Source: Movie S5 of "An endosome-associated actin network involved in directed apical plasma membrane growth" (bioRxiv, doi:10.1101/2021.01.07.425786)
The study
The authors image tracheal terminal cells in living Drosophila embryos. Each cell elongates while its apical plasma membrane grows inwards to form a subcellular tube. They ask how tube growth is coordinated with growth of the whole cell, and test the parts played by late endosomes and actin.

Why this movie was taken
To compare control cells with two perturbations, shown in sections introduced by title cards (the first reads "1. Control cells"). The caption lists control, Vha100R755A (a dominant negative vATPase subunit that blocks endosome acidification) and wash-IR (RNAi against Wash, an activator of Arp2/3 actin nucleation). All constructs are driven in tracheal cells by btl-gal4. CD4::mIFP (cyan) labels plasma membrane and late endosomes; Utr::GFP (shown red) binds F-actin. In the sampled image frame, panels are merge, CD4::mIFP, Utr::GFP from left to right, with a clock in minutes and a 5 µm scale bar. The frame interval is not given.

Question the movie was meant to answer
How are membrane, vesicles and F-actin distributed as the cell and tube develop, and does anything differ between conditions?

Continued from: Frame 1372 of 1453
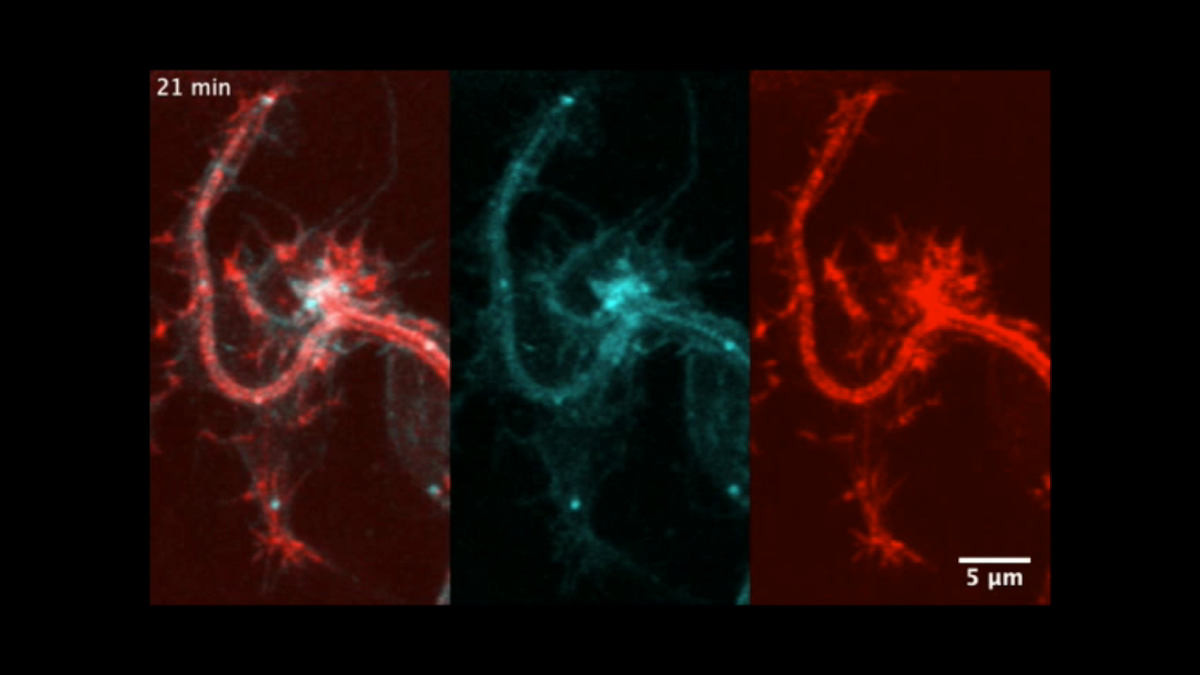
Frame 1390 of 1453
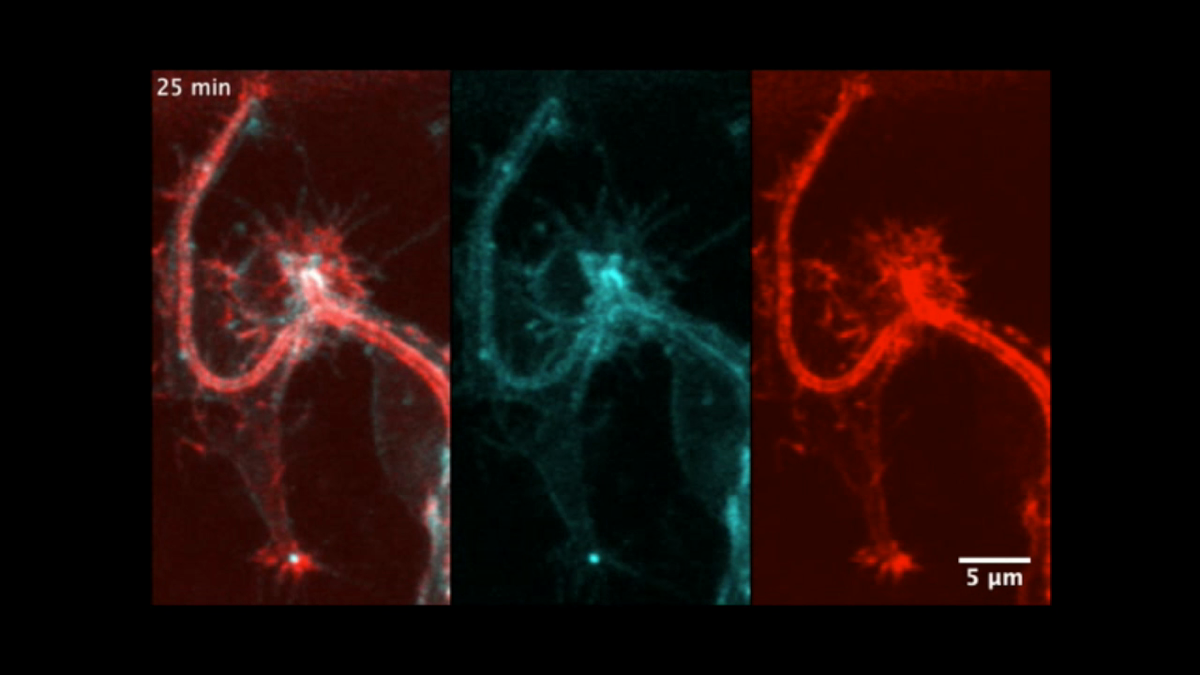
The *wash* RNAi cell again brings a CD4 punctum, probably a late endosome, right to an actin-rich tip that its tube never enters, as one was there at 5–12 min. The punctum in the bypassed outgrowth moves about 4–5 µm further from the tube's bend, fastest between 22 and 23 min. It ends inside the tip actin, which gathers from a spread fork into a compact cluster and advances at most about 2 µm. Because the punctum catches up with the tip, it is not simply carried by outgrowth; motor transport or actin-based pulling is likely, so Wash depletion leaves endosome delivery working here.

By 25 min two CD4- and actin-positive edges taper to that tip with no track between them, strengthening the case that the tube lacks a branch there. Repeated endosome arrival at tip actin is therefore not enough to recruit a tube in this cell.

The tube keeps its U-shape and continuous actin sheath. The CD4 punctum at its far end dims from 23 min, but that tip reaches the field edge, so its loss is uncertain.

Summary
A tracheal terminal cell extends its basal surface at an actin-rich tip while apical membrane, sheathed in actin, lines a growing internal tube. In the control (0–52 min), the short cell became a slender process. A probable tube arched from the stalk-cell junction at the start, ran along the cell axis from about 10 min and kept pace with the tip. From 18 min CD4 puncta, probably late endosomes, lay ahead of its end; later they usually marked that end, about 3–5 µm behind the leading actin. A side arm with its own actin core had a punctum at its end at 52 min.

With acidification blocked by Vha100R755A (1–52 min), the cell grew two outgrowths. The thick part of its probable tube formed by 12 min, lay on the side of the broad outgrowth, and was then remodelled at about 8–11 µm without clear lengthening. CD4 puncta entered both outgrowths.

The *wash* RNAi cell (1–25 min) already had a long, actin-sheathed probable tube that made a U-turn into a second outgrowth. The first outgrowth, which the tube bypassed, kept its length and held a CD4 punctum in its tip actin at 5–12 min and again by 23–25 min.

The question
The movie answers this partly. Distributions are clear: CD4 marks the cell outline, the tube and puncta, while Utr::GFP marks the tip, the cortex and a sheath along the tube. The conditions do look different. Control puncta sit ahead of or at the end of a tube aligned with growth (frames 262, 403, 469). In the Vha100R755A cell the thick tube stays short and puncta lie away from its end, in two outgrowths (811, 976). The *wash* RNAi tube is long and well sheathed but bypasses an outgrowth that contains a punctum (1222, 1390). In both perturbed cells, the outgrowth without a visible tube points the way the control grew. This suggests that acidification and Wash help guide the tube more than they permit outgrowth, endosome movement or actin assembly. One cell per condition, unmatched stages and no late-endosome-specific or luminal marker prevent a firm conclusion about cause.

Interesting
1. At the control tube end, the bright punctum was about 7 µm behind the leading actin at 45 min, then one advanced 4–5 µm by 48 min while another went about 5 µm toward the stalk. The end may be a docking site supplied by transport in both directions. Confidence is moderate, because identities rest on one frame per minute. Photoconverting a Rab7-tagged endosome in faster volumes would test this.

2. In the *wash* RNAi cell, puncta reached the bypassed tip twice, by 5 min and by 23–25 min, without a tube following. Endosome delivery and tube guidance may be separable, with Wash-dependent actin perhaps linking them. The movement is clear; the interpretation is tentative. Tracking puncta with an apical marker, then disrupting microtubules or motors, would test it.

3. In the Vha100R755A cell a thin CD4 line curved back from the thick track from about 37 min, and by 52 min a strand had peeled away to enclose a dark wedge. Apical membrane may be looping or dilating instead of extending toward the control's direction of growth. Confidence is low, since folds and cell edges look similar. A luminal marker and electron microscopy would distinguish these.

